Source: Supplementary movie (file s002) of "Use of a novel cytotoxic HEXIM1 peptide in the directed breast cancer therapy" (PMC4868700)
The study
The authors made a short peptide from the basic region (BR) of the human protein HEXIM1, joined it to carrier peptides such as the cell-penetrating FGF peptide, and tested what it does to cultured human cells with and without p53.

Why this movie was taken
It appears to belong to the live-imaging experiment in which HCT116 human colon cancer cells, either p53 wild-type or p53 knockout, were grown overnight on glass and given vehicle (0.5% DMSO), FGF peptide alone or FGF-BR peptide (peptides at 30 µM). The file has no label, so the p53 status and treatment are not certain; it is most likely one of the controls (vehicle or FGF alone). Single panel, differential interference contrast (DIC) on a spinning disk confocal microscope, in grey; no fluorescent marker is shown. 20 frames; the time interval and scale are not printed or stated for the movie.

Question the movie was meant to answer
Does the appearance of the cells change over time under this treatment, and if so, how and where?

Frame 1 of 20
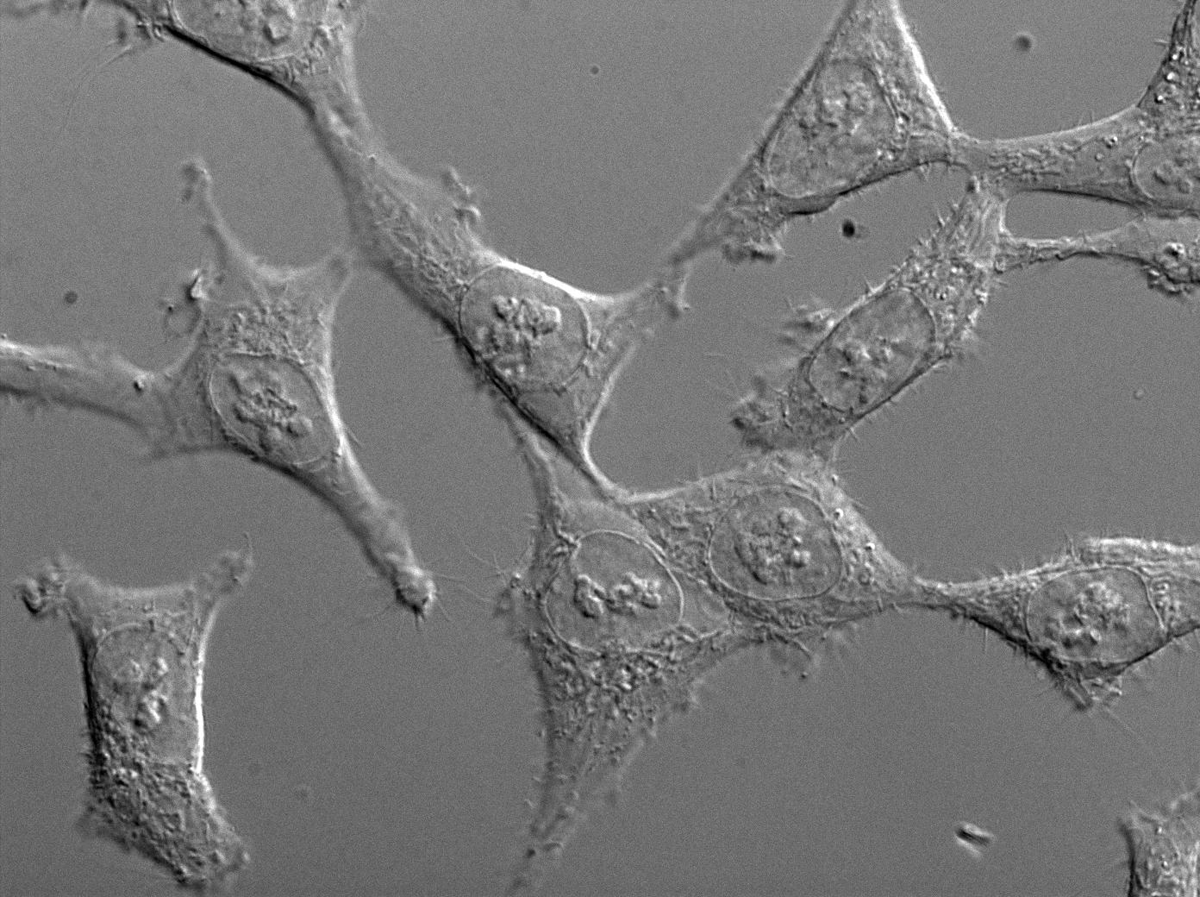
These human colon cancer cells are alive, attached and well spread, stretched between the glass and their neighbours by arms and actin-based protrusions. Elongated cell bodies taper into processes that meet other cells in a loose network, while fine filopodia or retraction fibres fringe the edges, small ruffled tips end several arms, and the left-hand triangular cell raises a folded ruffle on its flank. DIC shows refractive-index gradients, so dense structures stand out without a label. Each nucleus has a smooth, continuous outline around large, lobed nucleolar masses, the usual look of cells making ribosomes actively. The surrounding cytoplasm is packed with granules and short threads, probably vesicles and mitochondria.

The experiment asks whether a peptide entering from the medium disturbs this organisation. In other work, full-length HEXIM1 uses its basic region to bind 7SK RNA and restrain P-TEFb, the kinase that releases paused RNA polymerase II; the same region, with the C-terminus, is needed to bind p53, and HEXIM1 also binds nucleolar nucleophosmin (PMC3795367). The FGF sequence is meant to carry the peptide across the plasma membrane. Damage could therefore appear as blebbing, swelling, retraction, or altered nuclei and nucleoli.

None of the cells shows obvious swelling, large blebs or nuclear condensation now, so this is a healthy-looking baseline, though it cannot reveal p53 status or treatment.

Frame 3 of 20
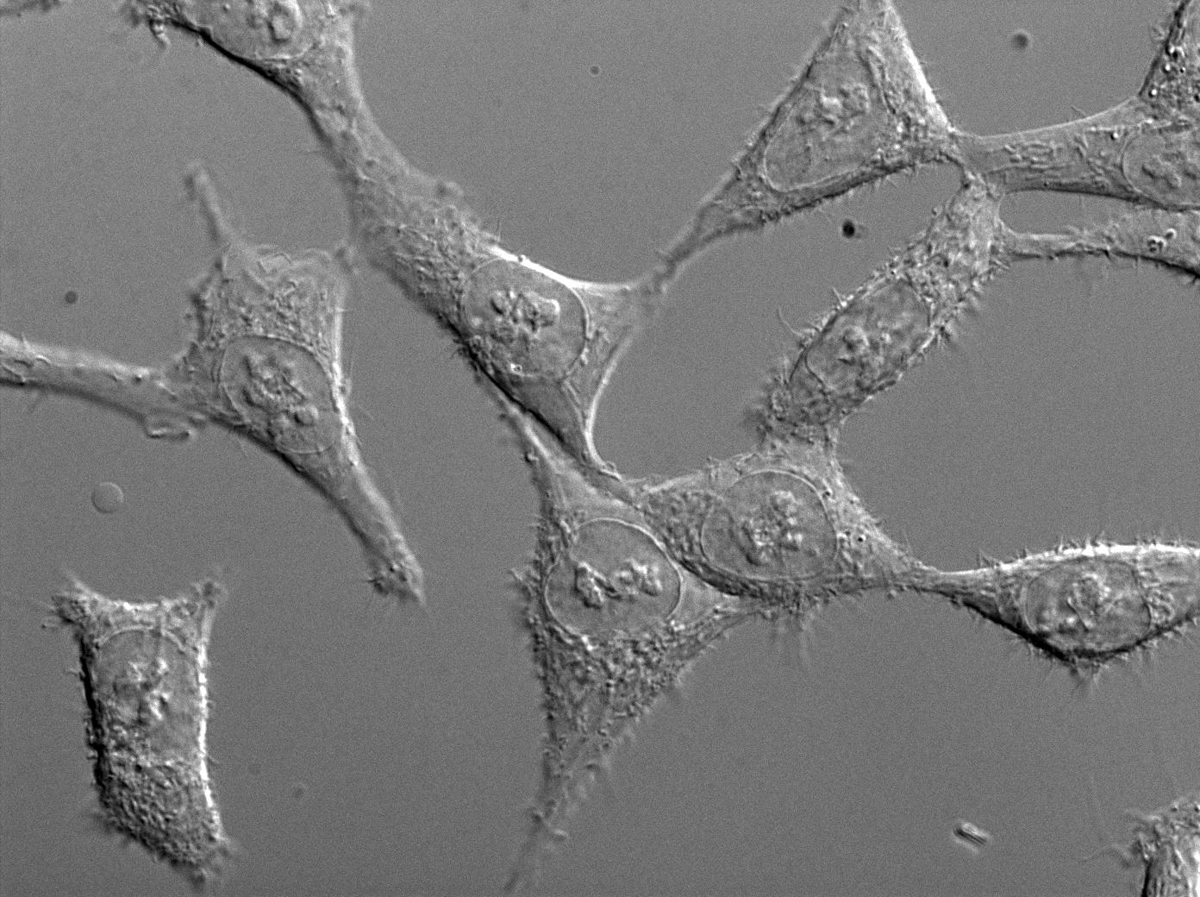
Most of these cells are drawing in their active margins while staying attached, but one is still protruding. The upper triangular cell loses the frill at its base, the elongated cell beside it trims ruffles from its flank and its ragged free end, and the isolated cell pulls in its corner lobes and its base while its waist keeps its width. Short spikes now fringe most edges. They are probably filopodia and retraction fibres left where membrane withdrew, although a slight focus shift could make some of them more visible.

The left-hand triangular cell runs the other way. Its flank ruffle first swells into a folded cluster and then gives way to ragged folds along that side, while thin folds spread over its upper edge and a new flap curls out beneath its side arm. Branched-actin protrusion has therefore not slowed in every cell. A shared cause such as handling or temperature could explain why many edges retract together, but ordinary, locally timed ruffle turnover fits at least as well.

Nuclear outlines remain smooth and nucleoli lobed, with no gross swelling or widespread blebbing. The change so far is at the cell edge, and it does not identify the treatment.

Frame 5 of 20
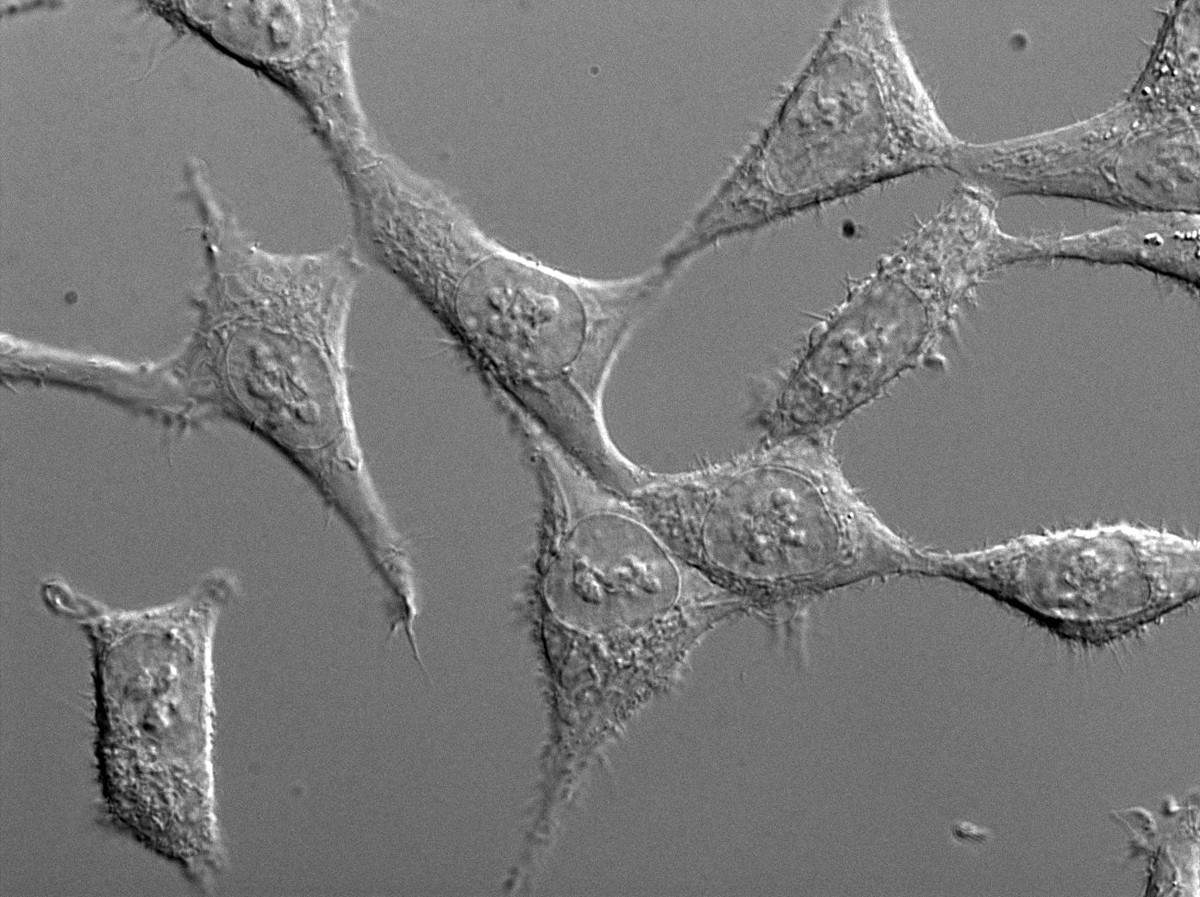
The cells keep trimming their edges, but protrusion has not shut down. The left-hand triangular cell's folds subside and its long free arm narrows to a point ending in a fine thread, either a filopodium or a retraction fibre. The elongated cell beneath the upper triangular cell draws its top end away from the junction there, yet stays joined by a narrow bridge and by an arm on one side.

In the latest step, the isolated cell, whose base and corners had drawn in further, pushes a rounded lobe out of each upper corner, one of them a clear open loop. New protrusion so soon after withdrawal points to local ruffle turnover rather than a lasting retraction, although the lobes could be membrane bulges instead. The elongated cell also gains a few small round bumps along its sides, possibly blebs where cortical tension forces membrane off the actin cortex.

Nuclei keep continuous outlines around lobed nucleoli, and no cell swells. The visible change remains peripheral and modest, which does not settle the treatment.

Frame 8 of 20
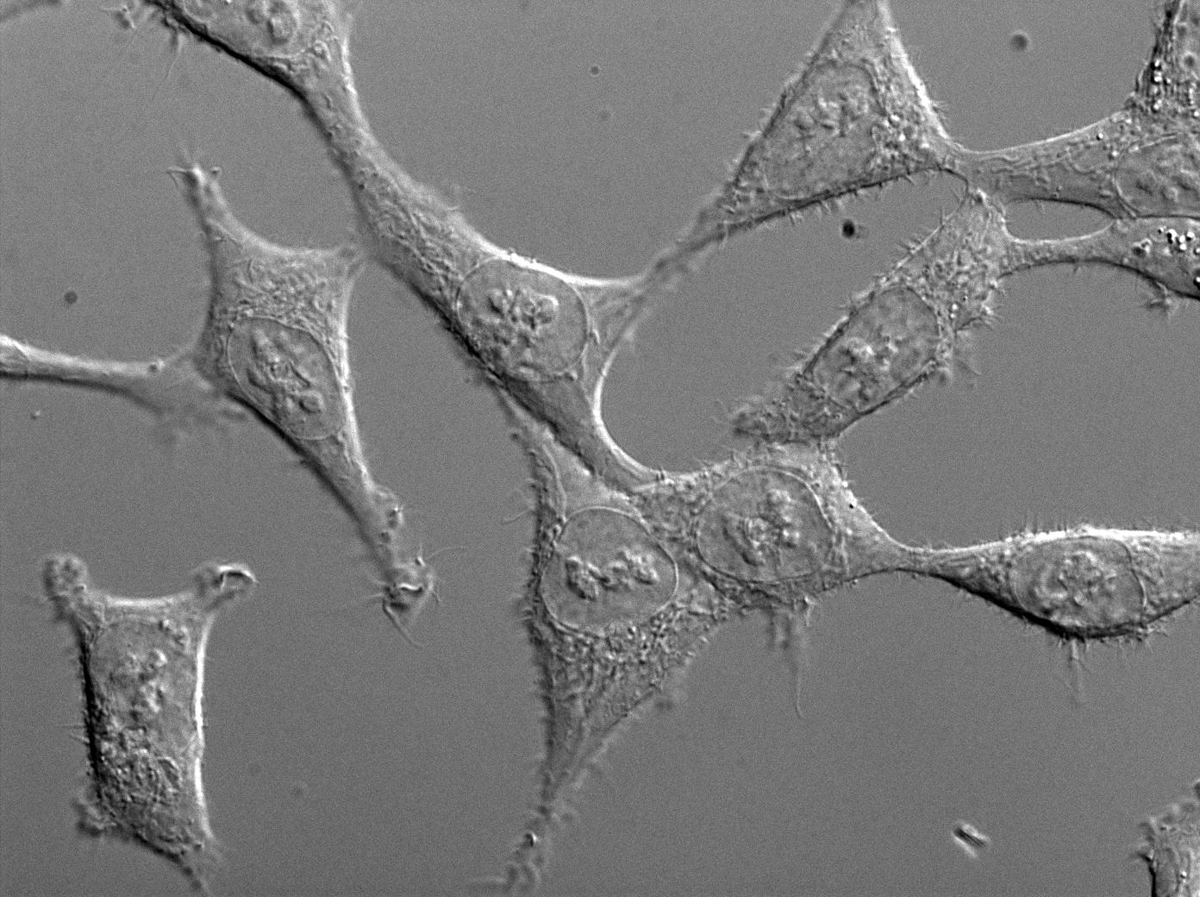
The cells are remodelling their edges rather than simply contracting, with each tip running its own cycle of protrusion and withdrawal. The left-hand triangular cell's tapered arm first swings its thread sideways, then sprouts a star of spikes and finally a folded ruffle, much like a growth cone. The thread's swing fits a free filopodium, or a fibre that let go, better than one firmly stuck to the glass.

The isolated cell's upper corners work out of step: one turns its loop into a rounded, ruffled lobe, and only later does the other raise a folded ruffle. This supports local actin turnover, probably Rac- and Arp2/3-driven, over a cue shared by all edges.

The elongated cell inflates one side bump into a round, smooth-rimmed lobe that by the next frame has collapsed to a small ragged patch of folds at the same site. That folded remnant fits a brief ruffle, although a bleb re-covered by actin cortex remains possible; the quick reversal argues against membrane rupture. Nuclei remain smoothly outlined with lobed nucleoli, and no cell swells, so membrane and nuclear organisation appear intact.

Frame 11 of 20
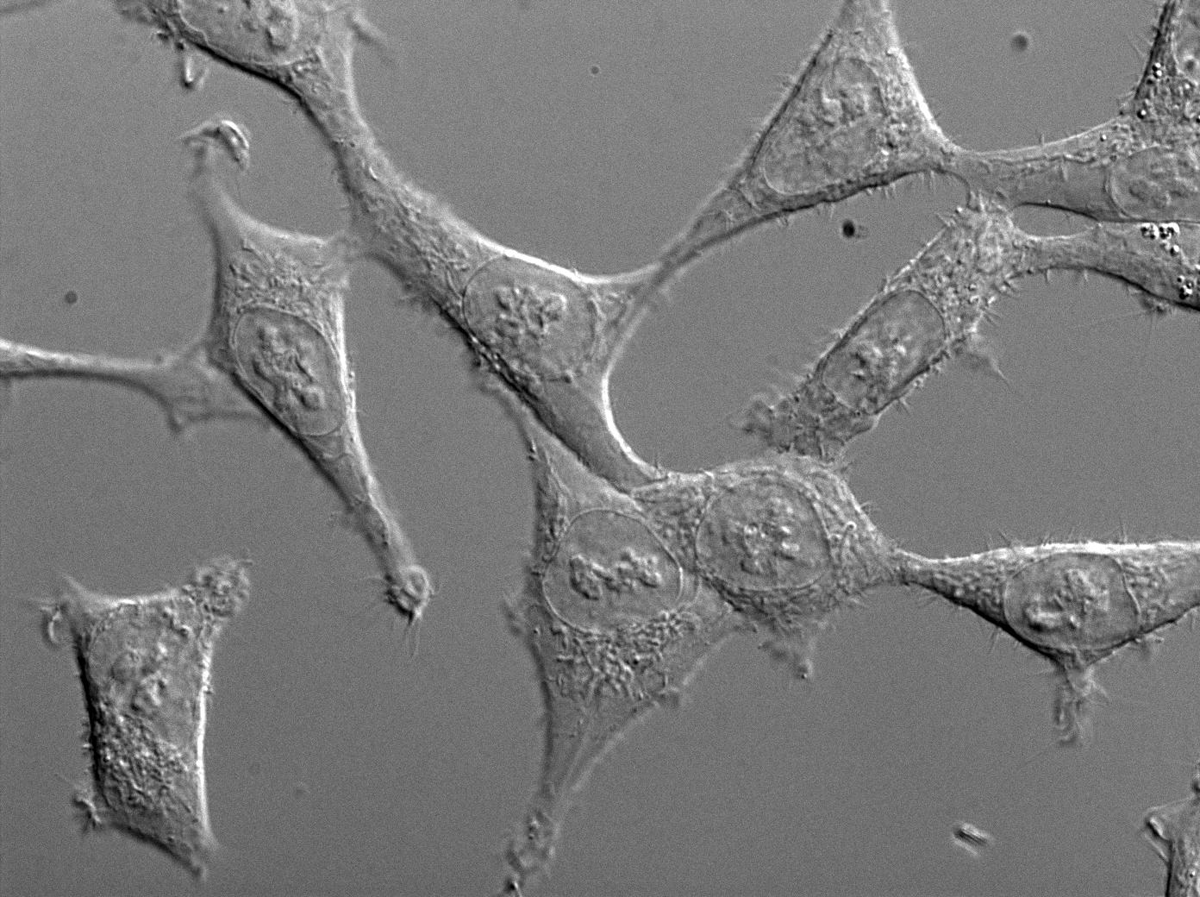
The cells are starting new protrusions from their flanks as well as recycling ruffles at their tips. The spindle-shaped cell to the right shows this best: one thin filament below its nucleus gains a small flared end, then a curled ruffle, and finally a branched, spiky veil, while the margin at its base is drawn into a peak. Actin assembly has probably spread from a filopodium into a side arm, with cortical tension shaping the base.

The left-hand triangular cell raises a folded ruffle on its upper arm as its lower tip shrinks to a compact knob. The isolated cell's right corner opens a round ruffle that collapses into a spiky stub. The elongated cell again pushes out a rounded side lobe near its earlier one; this becomes ragged and then a thin, pointed sheet, as expected of a ruffle rather than a bleb.

One change is steadier. Two neighbours at the right lengthen their contact, so the gap between their arms falls to less than half its frame-8 area as the lower, granule-bearing arm thickens.

Nuclear outlines and lobed nucleoli persist without swelling. Sustained motility argues against acute membrane damage so far, as expected of a control but not proof of one.

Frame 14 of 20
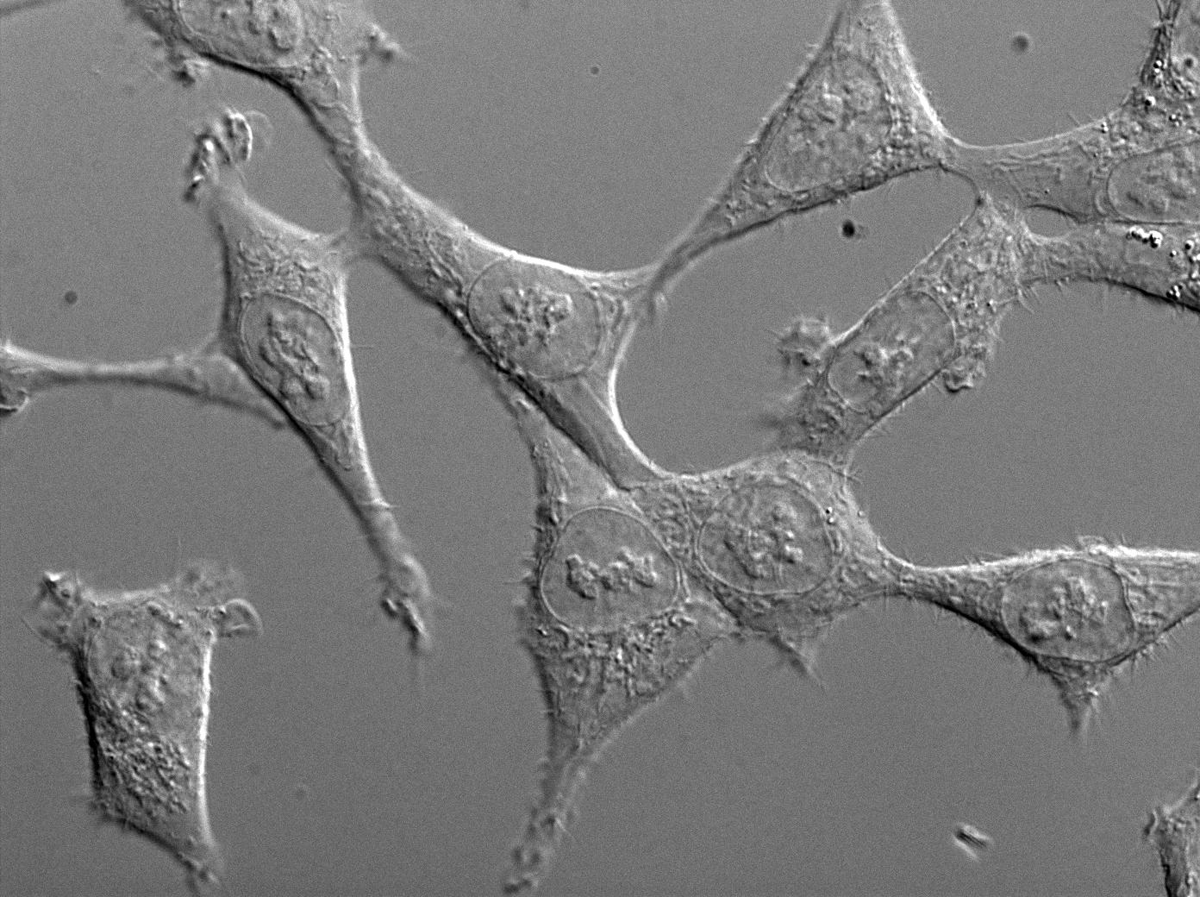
The cells are trying out protrusions and keeping few of them. The spindle-shaped cell withdraws its new side arm: the spiky veil first bunches into a knob, then shrinks to a short, spiked peak. The arm I described as forming was therefore a temporary probe, probably one whose adhesions to the glass were too weak to resist actomyosin pull and rearward actin flow.

Meanwhile the elongated cell ruffles on both flanks. Its pointed sheet rounds up and curls back on itself, and a new frilled lobe appears on the opposite side beside the nucleus and persists into the next frame. The left-hand triangular cell expands its upper ruffle into several folds and unfurls its compact lower knob into a longer, ragged tip, while the isolated cell's right corner raises another loop.

Folded ruffles like these can close into macropinosomes in other cells, but no closure is clear here. Nuclei and lobed nucleoli remain intact, so the visible change is still local edge turnover.

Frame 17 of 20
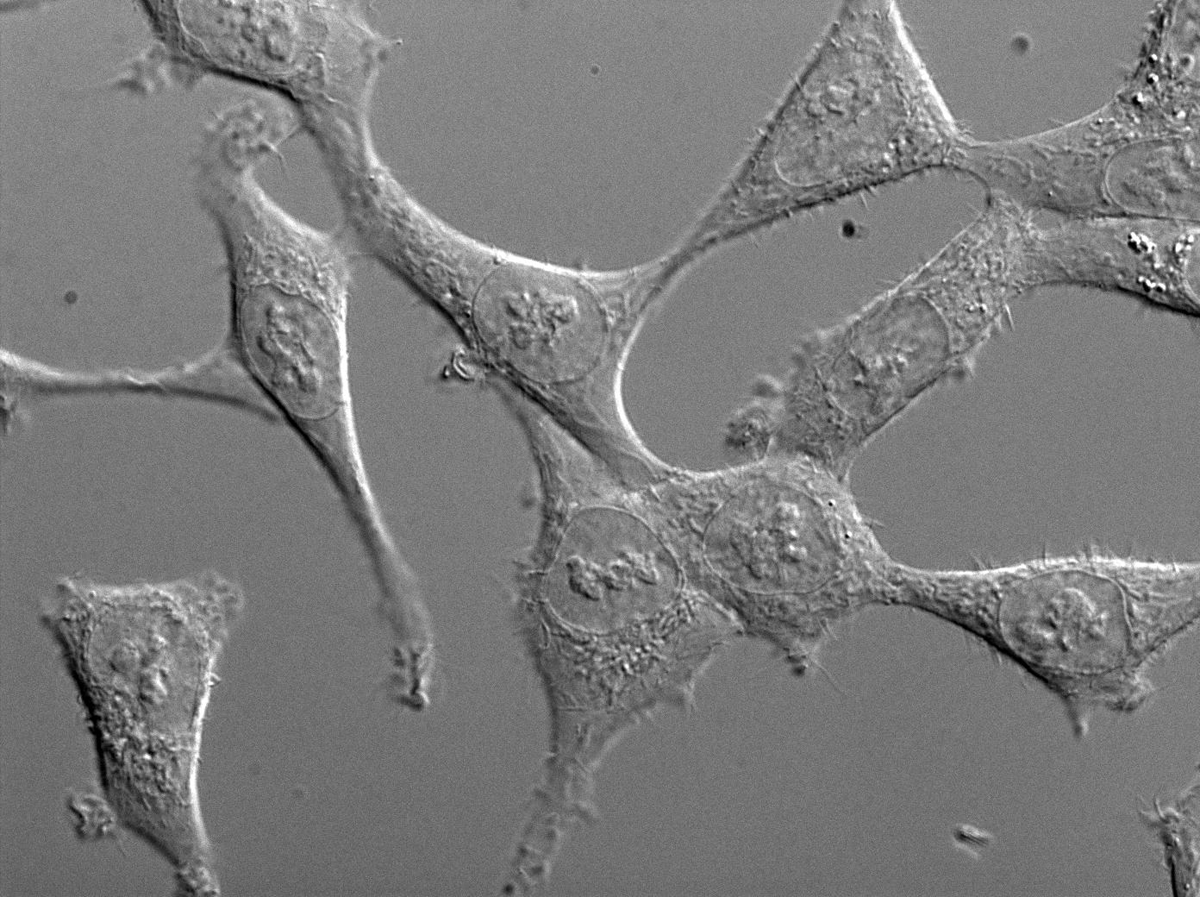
The cells are relocating their protrusive activity: as old ruffles fold away, new ones start at other places on the same cell. The isolated cell shows this best, flattening its corner loops into a low, spiky edge before it pushes a folded ruffle from its flank near the tapered end. The elongated cell loses most of both lobes beside its nucleus while a frilled cluster grows at its lower end, the bridging cell curls a new ruffle out beneath its nucleus, and the spindle-shaped cell raises one beside its spiked peak. Such switching would fit local Rac activity and competition for actin regulators, though neither is visible.

Some changes do not reverse. The left-hand triangular cell sends its lower arm further out, while its nucleus has moved about two-fifths of its own length toward the upper arm since frame 1. The upper ruffle spreads into a veil that reaches the neighbouring arm; adhesion or mere overlap cannot be distinguished. The two neighbours at the right have almost closed the gap between them as the lower cell's body, granules and nucleus advance into view.

Nuclei and lobed nucleoli persist without swelling, so motility continues with no sign of acute injury.

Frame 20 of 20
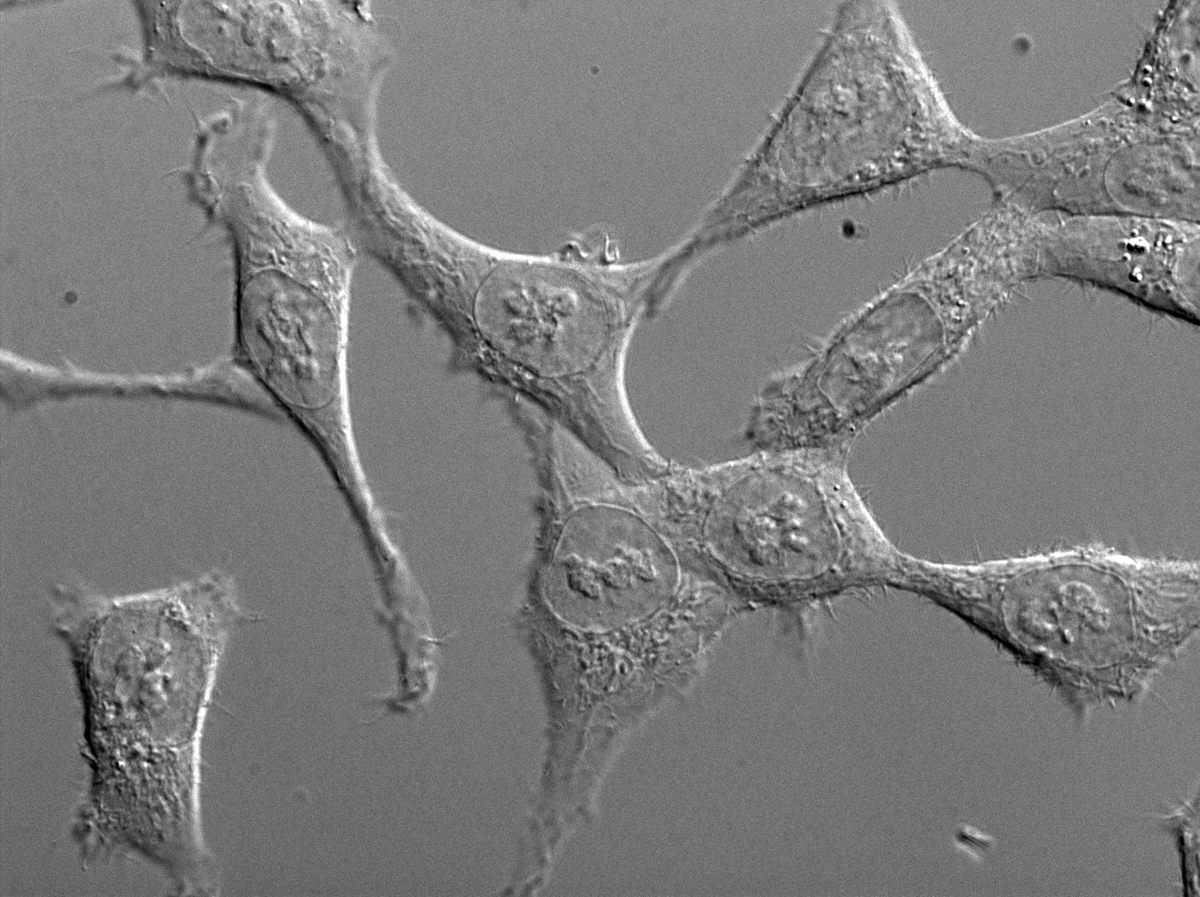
The cells end the movie still cycling protrusions, withdrawing ruffles on one side while raising them elsewhere. The bridging cell shows the switch: the ruffle beneath its nucleus shrinks to small bumps while a new one starts on the opposite edge and grows into upright loops. The two overlap in time, as expected if actin assembly shifts gradually between sites.

The elongated cell draws its frilled cluster back into a blunt, spiky end. The isolated cell first enlarges its flank ruffle, then pulls it in to a small remnant. Actomyosin pull and rearward flow probably clear these weakly anchored folds. The left-hand triangular cell's veil leaves the neighbouring arm as its folds gather on the far side, so any contact there was not lasting adhesion. Its lower tip holds its reach while the nucleus continues toward the upper arm. The two neighbours at the right, by contrast, keep their long contact.

Nuclear outlines and lobed nucleoli persist, without swelling or widespread blebbing. The movie therefore shows reversible edge turnover on top of slow cell rearrangement, not progressive injury, which fits a control but cannot establish treatment or p53 status.

